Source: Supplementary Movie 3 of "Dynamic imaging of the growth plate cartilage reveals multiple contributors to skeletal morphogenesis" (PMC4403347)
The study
The authors culture the metacarpal, a long bone cartilage of the forelimb, from embryonic day 8 chick embryos in agarose grooves, film it live, and measure what individual cells in the proliferative zone do while the cartilage is in culture.

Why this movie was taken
It is part of the basic tracking data from an untreated explant. A GFP retrovirus injected into the limb bud at day 3 labels the cytoplasm of nearly all chondrocytes (green); dark gaps between cells are mostly extracellular matrix. Red dots are computer-placed spots marking segmented proliferative zone cells in a region of about 220 x 90 x 90 µm; they are not a second stain. Single panel, 3D rendering from two-photon stacks (1 µm steps), one per hour for 55 h; printed clock in h:min:s. The bone's long (proximo-distal) axis appears to run vertically; which end is distal is not labelled. Whether all tracked cells are shown is not stated. Scale bar 40 µm.

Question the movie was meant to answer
Do the marked cells change position relative to the frame and to each other over time, and if so, in which directions and by how much?

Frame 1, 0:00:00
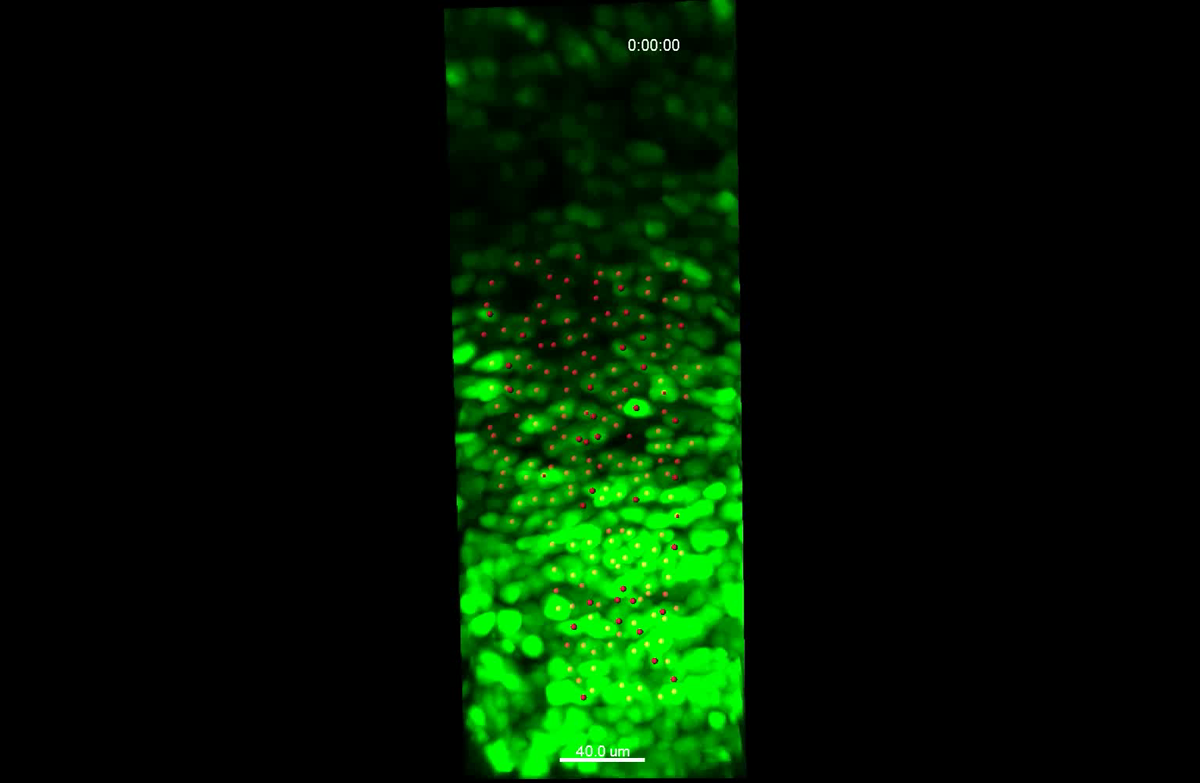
This is embryonic growth plate cartilage, in which chondrocytes sit in a matrix of collagen and proteoglycan that they secrete themselves. From other work, small round resting cells near the joint end feed a proliferative zone of flattened cells, which later stop dividing and enlarge as hypertrophic cells. Division, matrix secretion and cell swelling together lengthen the bone. In chick metacarpal, flattened cells divide across the bone axis and some sisters then pivot toward columns (PMC5634781), although stiff matrix leaves little room to crawl.

At the start, the tissue is densely cellular. Through the tracked middle, many chondrocytes are flattened, with their long sides across the bone axis, as expected of proliferative cells. They lie staggered, without obvious long columns, separated by thin dark seams of matrix. The authors' wider view of the same explant suggests that the dim end faces the broad, resting-zone end and the brighter end faces the narrow shaft, so larger, rounder cells there may be approaching hypertrophy. Which bone end this is remains unlabelled. Cytoplasmic GFP varies greatly between neighbours, probably through differences in proviral expression, with imaging depth contributing; it does not report growth or division.

The marked cells span about 200 µm along the axis. If matrix and cell volume expand, neighbours should separate mostly lengthwise; rearrangement should change who neighbours whom, while drift would carry all cells together. One time point cannot distinguish these.

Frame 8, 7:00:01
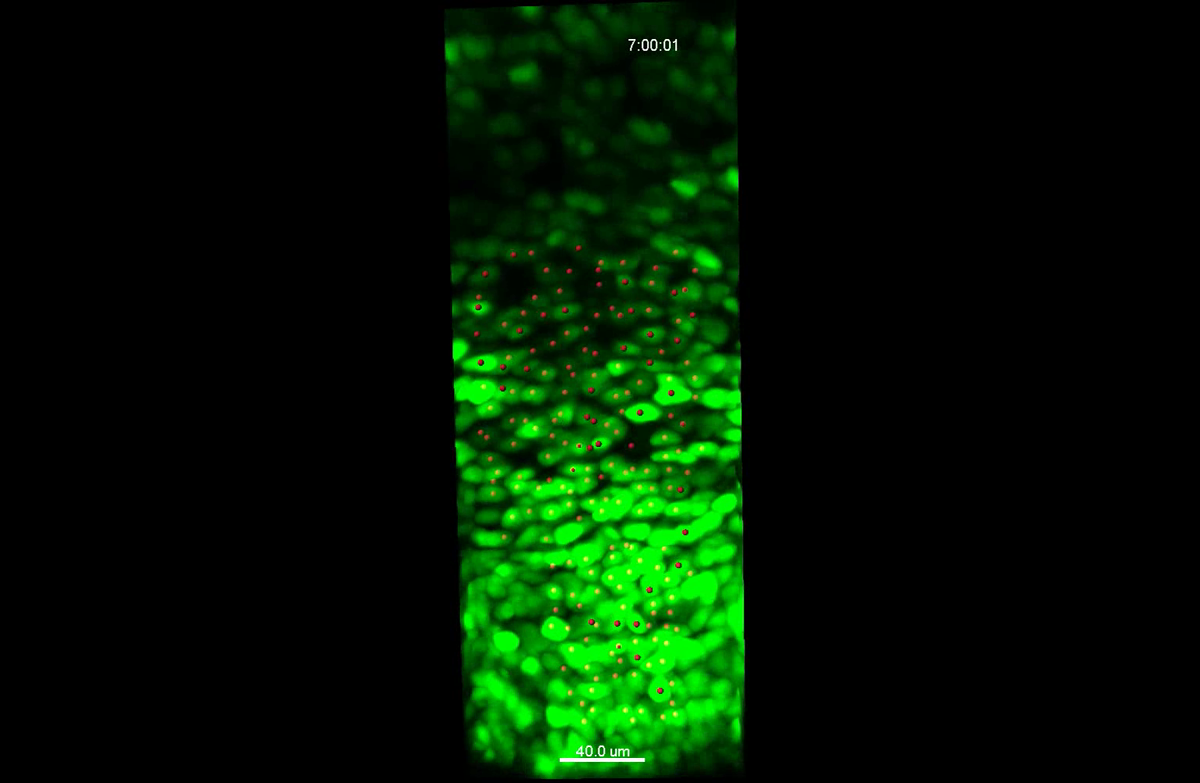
The cartilage is already expanding from within, with its cells carried along as the tissue between and around them enlarges. The marked cells nearest the dim end shift about 4–5 µm one way while those at the bright end shift about 11 µm the other way, with displacement graded between. Drift alone could not do this. The marked length grows by roughly 16 µm, about 8% in 7 h, and gradually, without a sudden jump.

Growth is not purely lengthwise: marked cells also spread sideways by about 9% through the dim and middle parts and about 5% at the bright end, so my expectation of mostly lengthwise separation needs qualifying. The authors' wider view shows the whole explant broadening over these hours too, so general swelling or settling into culture is more likely than tissue tilt.

Recognisable groups, such as a row of three cells in the bright half, keep their neighbours, which argues against widespread crawling or intercalation so far. Matrix secretion and cell enlargement are probably both pushing; their shares cannot be read here, and I see no clear division.

Beside the bright half, one round, strongly GFP-expressing cell loses most of its signal between 4 and 6 h while the cell touching it stays bright. Death with leakage of GFP is possible, as is loss from the imaged depth.

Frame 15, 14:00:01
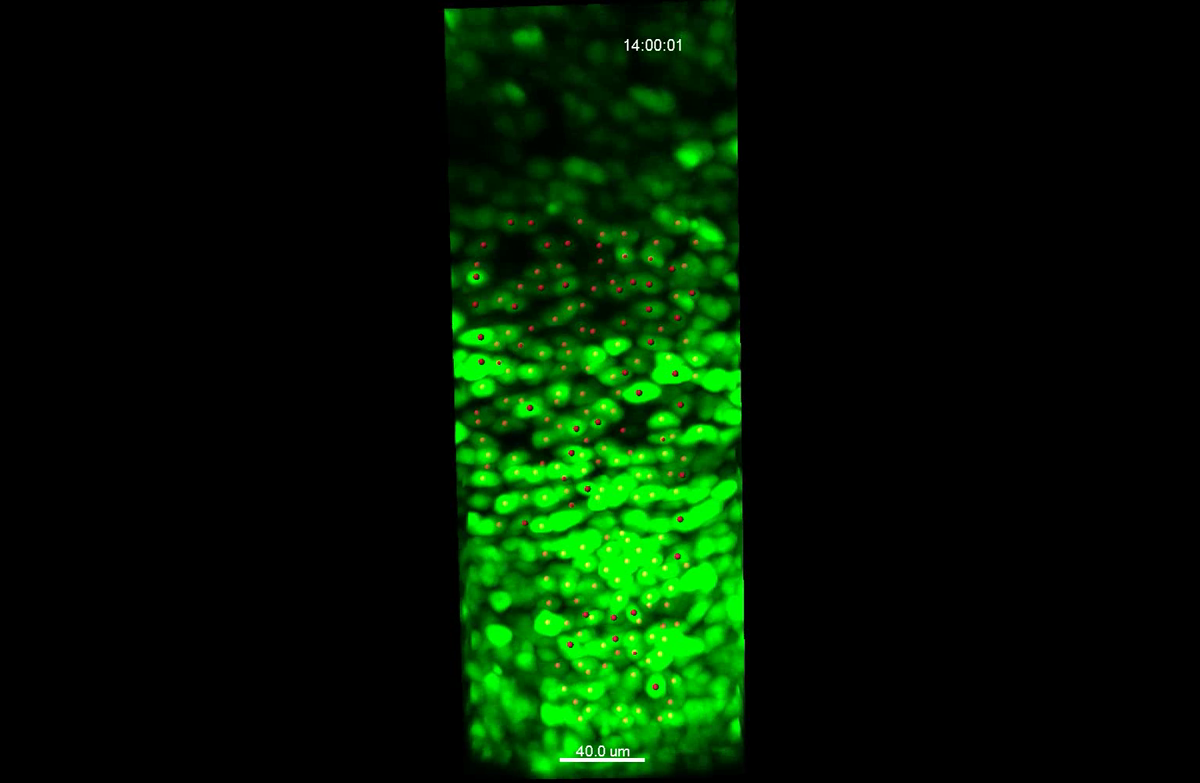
The cartilage keeps lengthening from within, and now mostly along the bone axis. Marked chondrocytes at the bright end barely move (about 1 µm), the row of three shifts about 4 µm toward the dim end, mid-zone cells about 8–9 µm, and the dimmest about 13–14 µm. The marked length thus gains roughly 13–15 µm, or 6% in 7 h, close to the earlier rate. The bright end had previously moved the opposite way, so whole-tissue drift has changed while internal separation continues; only relative motion reports growth.

Marked width changes by only about 2%, so the early sideways spread was probably a brief swelling or settling phase at the start of culture, not sustained widening.

The row of three and neighbouring mid-zone groups stay together, and cells remain flattened across the axis. This fits chondrocytes being passively carried as matrix and cell volume expand, rather than crawling. One mid-zone chondrocyte becomes brighter and more upright, perhaps rounding before division, but no daughters are resolved.

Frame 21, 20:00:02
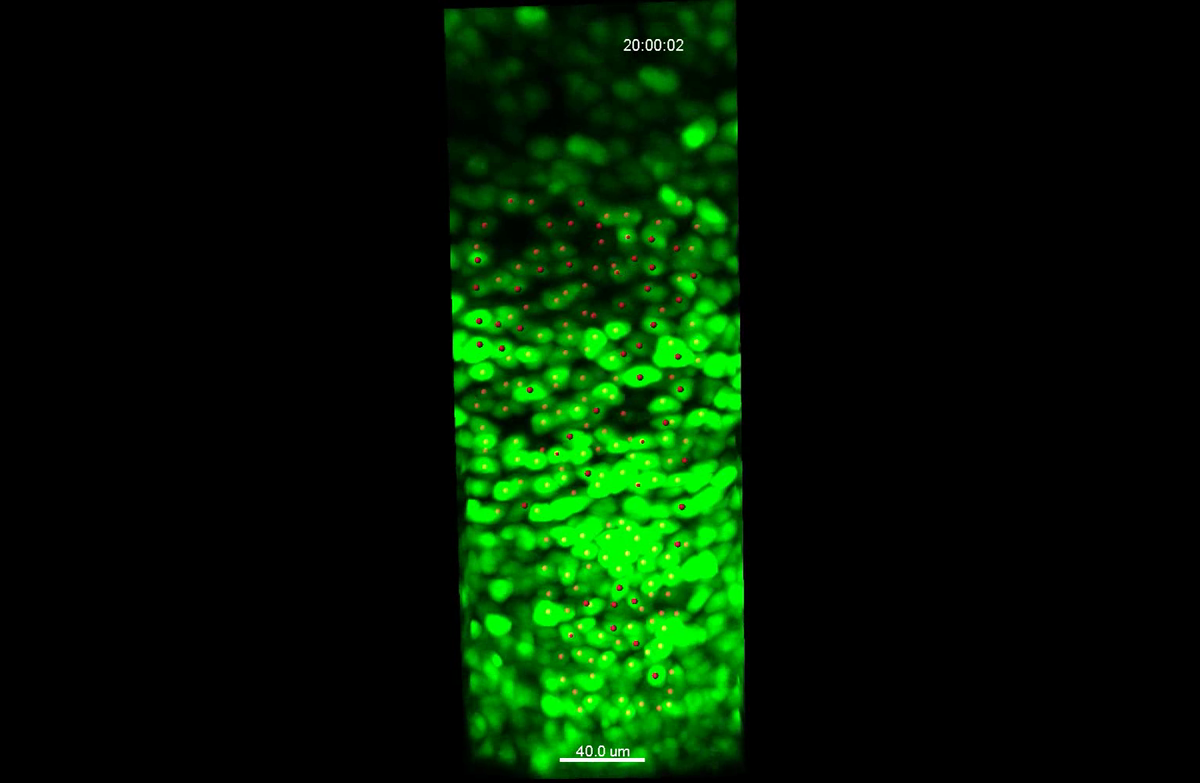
The cartilage is still lengthening along the bone axis, but more slowly. Every marked chondrocyte now moves toward the dim end: about 4–5 µm at the bright end, 5–6 µm in the row of three, 7–8 µm through the mid-zone and 9–10 µm at the dim end. Most of that is shared drift. The marked length gains only about 4–6 µm, roughly 2% in 6 h, or under half the earlier hourly rate. Marked width is essentially unchanged.

Separation is close to uniform, at about 2% in the dim, middle and bright thirds alike, so no one band is slowing alone. The slowing may be temporary or reflect culture conditions; the movie cannot tell.

Proliferation continues meanwhile. In the authors' division film of this explant, four marked cells in the dim half and middle are replaced by side-by-side pairs between 15 and 18 h. Cytoplasmic GFP hardly shows these divisions here. They are spread over several hours, without a visible jolt to neighbours.

Movement is steady and neighbours stay together, so matrix-embedded cells are still probably being carried passively. The bright, upright mid-zone chondrocyte remains upright and undivided for six hours, much longer than mitotic rounding normally lasts, which weakens my earlier suggestion of division there.

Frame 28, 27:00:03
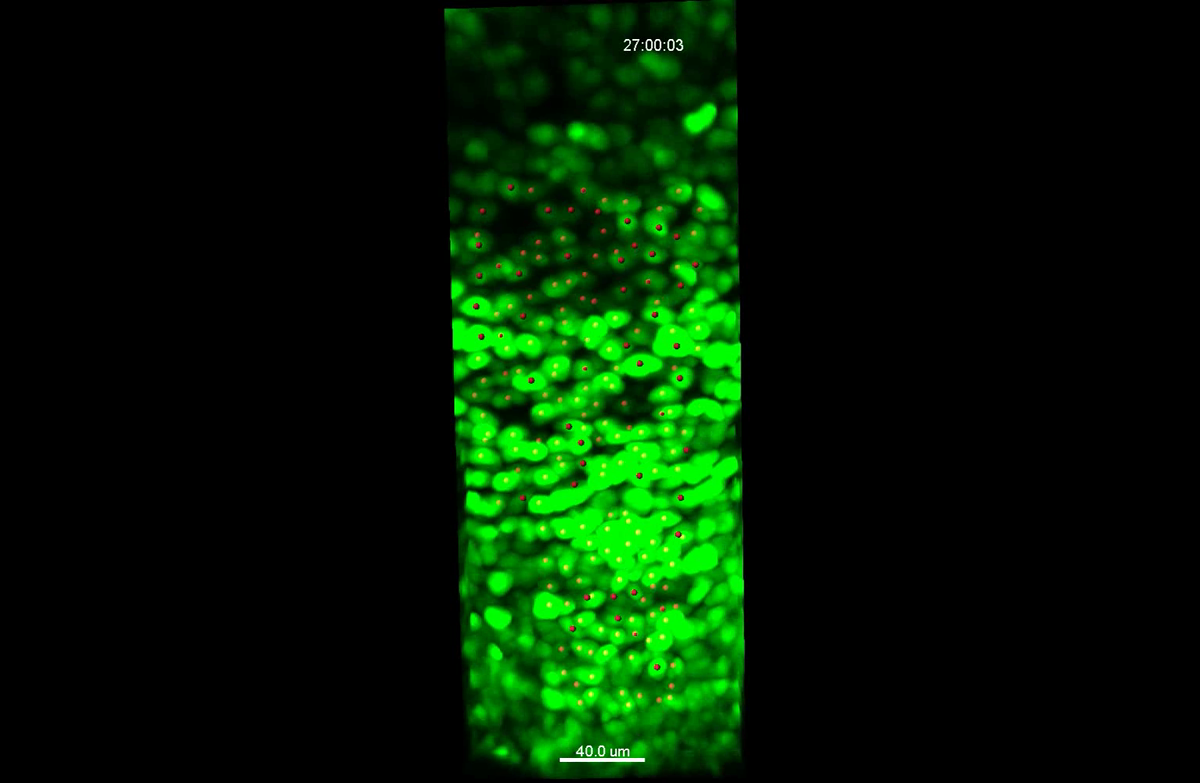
The cartilage is still elongating, but expansion has slowed again. All marked chondrocytes are carried toward the dim end, by about 3–4 µm at the bright end, 4–5 µm through most of the mid-zone and about 6–7 µm at the dim end. Most of this is shared movement. The marked length gains only about 3 µm, just over 1% in 7 h, roughly half the previous hourly rate. Width hardly changes.

Two successive slow intervals make a brief pause less likely. Reduced net matrix deposition or cell enlargement is probable, perhaps from culture conditions, but neither is measured here.

Flattened cells and their neighbours keep their arrangement, so passive carriage still fits better than crawling. One flattened cell on the dim side of the mid-zone broadens across the axis; the authors' division film of this explant has it dividing at 25 h, its daughters side by side. The upright mid-zone profile I called one chondrocyte carries two tracking spots throughout, so it may be two overlapping cells.

At the dim margin of the tracked zone, one strongly GFP-expressing profile brightens and then disappears between 21 and 22 h, while the cell touching it stays. Neighbours hardly shift in that hour, so death with loss of GFP is possible, though not shown.

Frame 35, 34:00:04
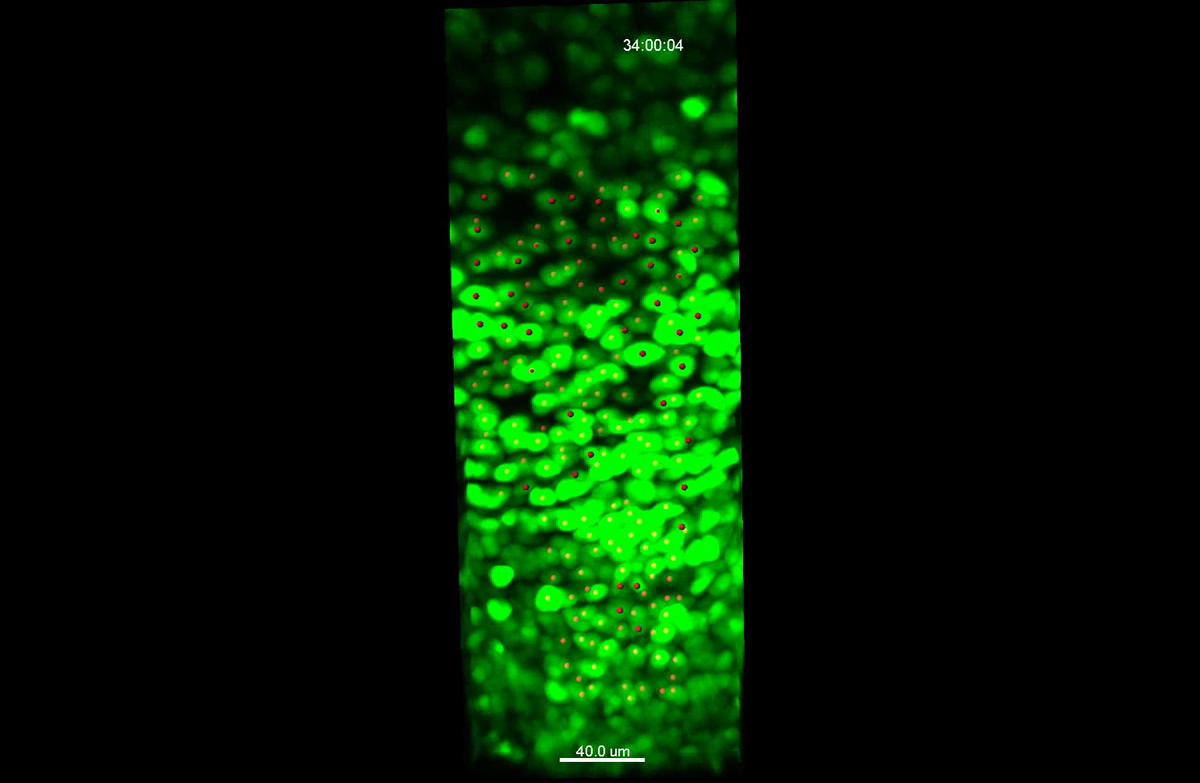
The cartilage is still elongating, but only slightly, and the earlier slowing seems to have levelled off. Marked chondrocytes are carried toward the dim end by about 3–4 µm at the bright end, 4–5 µm through the mid-zone and 6 µm at the dim end. The marked length therefore gains only about 2–3 µm, roughly 1% in 7 h and close to the previous interval. Width hardly changes. Most movement is again shared drift, with the slow gradient probably reflecting residual matrix deposition or cell enlargement.

Neighbour groups in the mid-zone persist, including the upright, double-spotted profile, so these cells are still riding with their matrix rather than exchanging places.

Beyond the tracked cells, toward the dim end, one strongly GFP-expressing profile stays elongated and two-lobed for most of the interval, then becomes compact within the final hour. Its area falls by about 40% at unchanged brightness, and its centre shifts about 3 µm toward the remaining lobe. Mitotic rounding is fast enough to do this, but should leave the cell's centre roughly in place, so the loss of one of two touching cells, by death or by leaving the imaged depth, fits at least as well. No daughters are visible.

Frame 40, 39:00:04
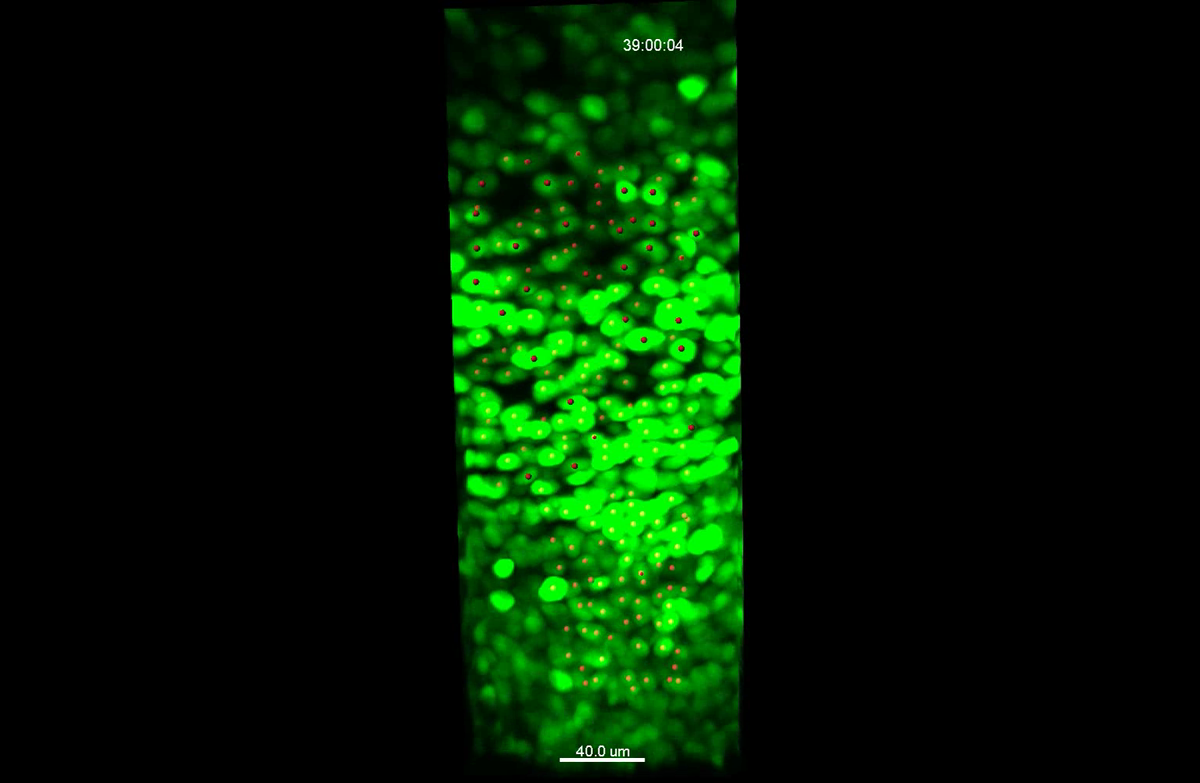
The cartilage is still lengthening slowly, with the first hint of recovery. Marked chondrocytes travel toward the dim end by about 4–5 µm at the bright end, 6 µm through the mid-zone and 7–8 µm at the dim end. The marked length gains 3–4 µm, about 1.5–2% in 5 h, against about 1% in the previous 7 h, with no clear widening. Shared drift per hour is also faster, but whole-explant shifting says nothing about growth. Neighbours, including the double-spotted upright profile, keep their arrangement, so cells still appear to ride passively with their matrix. The authors' division film of this explant has one more cell, on the dim side of the mid-zone, splitting side by side at 39 h; that split is not resolved here.

Beyond the tracked cells, toward the dim end, the profile that became compact at 34 h has broadened a little across the axis without separating into two daughters, so mitosis there is unproven. Nearby, another two-lobed, strongly GFP-expressing profile stays elongated until 38 h, then is compact an hour later. It loses about half of its total GFP at unchanged brightness, whereas a cell rounding for mitosis should keep its GFP. One of two touching cells has therefore probably disappeared, by death or by leaving the imaged depth.

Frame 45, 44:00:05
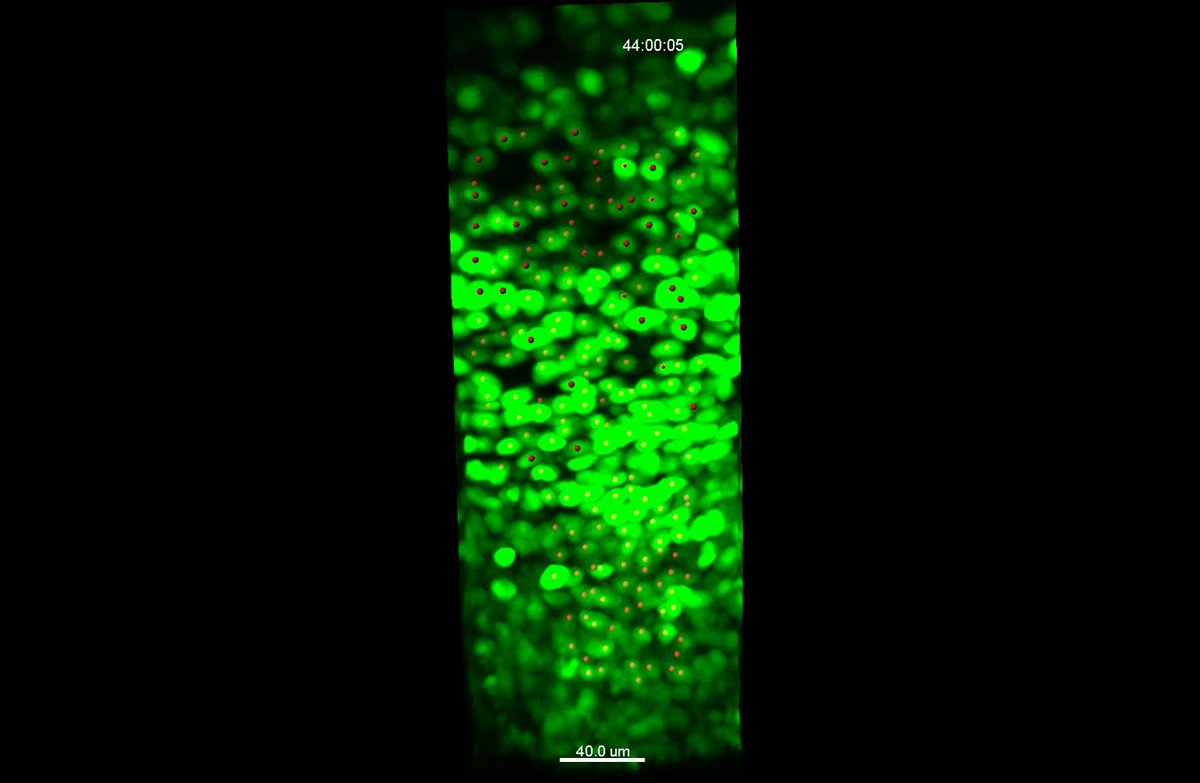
The cartilage is still lengthening, and faster than in the previous interval. Marked chondrocytes move toward the dim end by about 5 µm at the bright end, 8–9 µm through the mid-zone and 10–11 µm at the dim end. Shared drift accounts for much of this, but the marked length gains roughly 6 µm, or 2.5% in 5 h, with little change in width. Separation is spread through the whole marked zone, slightly greater in the dim and middle thirds (nearly 3%) than in the bright third (about 2%), so matrix deposition or cell enlargement is probably distributed and not confined to one band. A gradual tilt of the explant could contribute.

Flattened neighbours keep their order. Around 41–42 h a dark seam opens beside the upright double-spotted profile as an adjoining chondrocyte pulls clear by a micrometre or so, consistent with matrix insertion or a local shape change.

Cell division is still going on: the authors' division film of this explant has a cell among the bright, flattened cells below the mid-zone replaced by a side-by-side pair at 44 h. Overlapping GFP hides that split here. The two strongly GFP-expressing profiles beyond the tracked cells that became compact earlier stay single.

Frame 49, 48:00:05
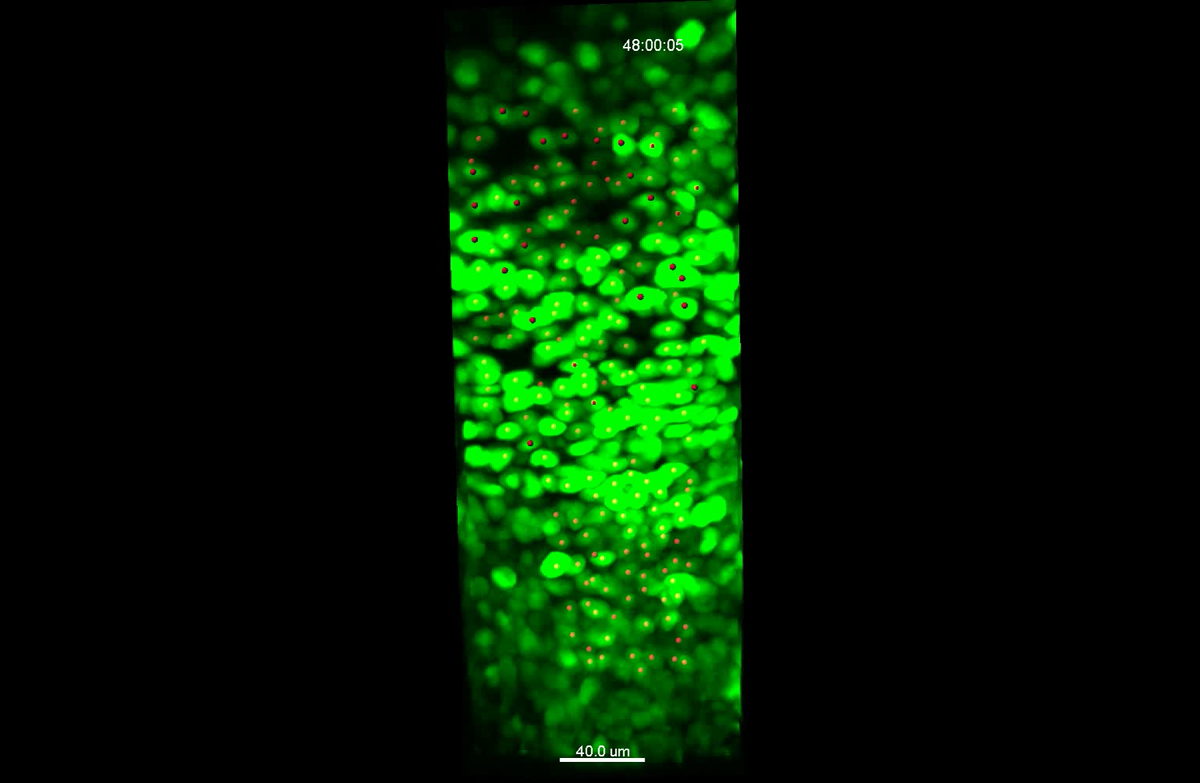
The cartilage is still elongating, slightly faster than in the last interval, and most of the new length arises outside the dim third. Marked chondrocytes shift toward the dim end by about 5 µm at the opposite end, 9 µm through the mid-zone and 10–11 µm at the dim end. The marked length gains roughly 6–7 µm, about 2.5% in 4 h, with little widening. Separation is about 3% through both the mid-zone and the densely packed, flattened cells below it, down to the opposite end, whereas cells in the dim third move almost as one block (under 1%). Such a regional difference suits matrix deposition or cell enlargement better than a gradual tilt.

Neighbours keep their order, including the upright double-spotted profile. One mid-zone chondrocyte shortens from elongated to compact after 46 h, without daughters.

Beside the tracked cells near the opposite end, a strongly GFP-expressing round cell vanishes between 45 and 46 h while its neighbour persists. It was at full brightness an hour before and nearby cells shift only about a micrometre in that hour, so lysis is plausible, though loss from the imaged volume is not excluded.

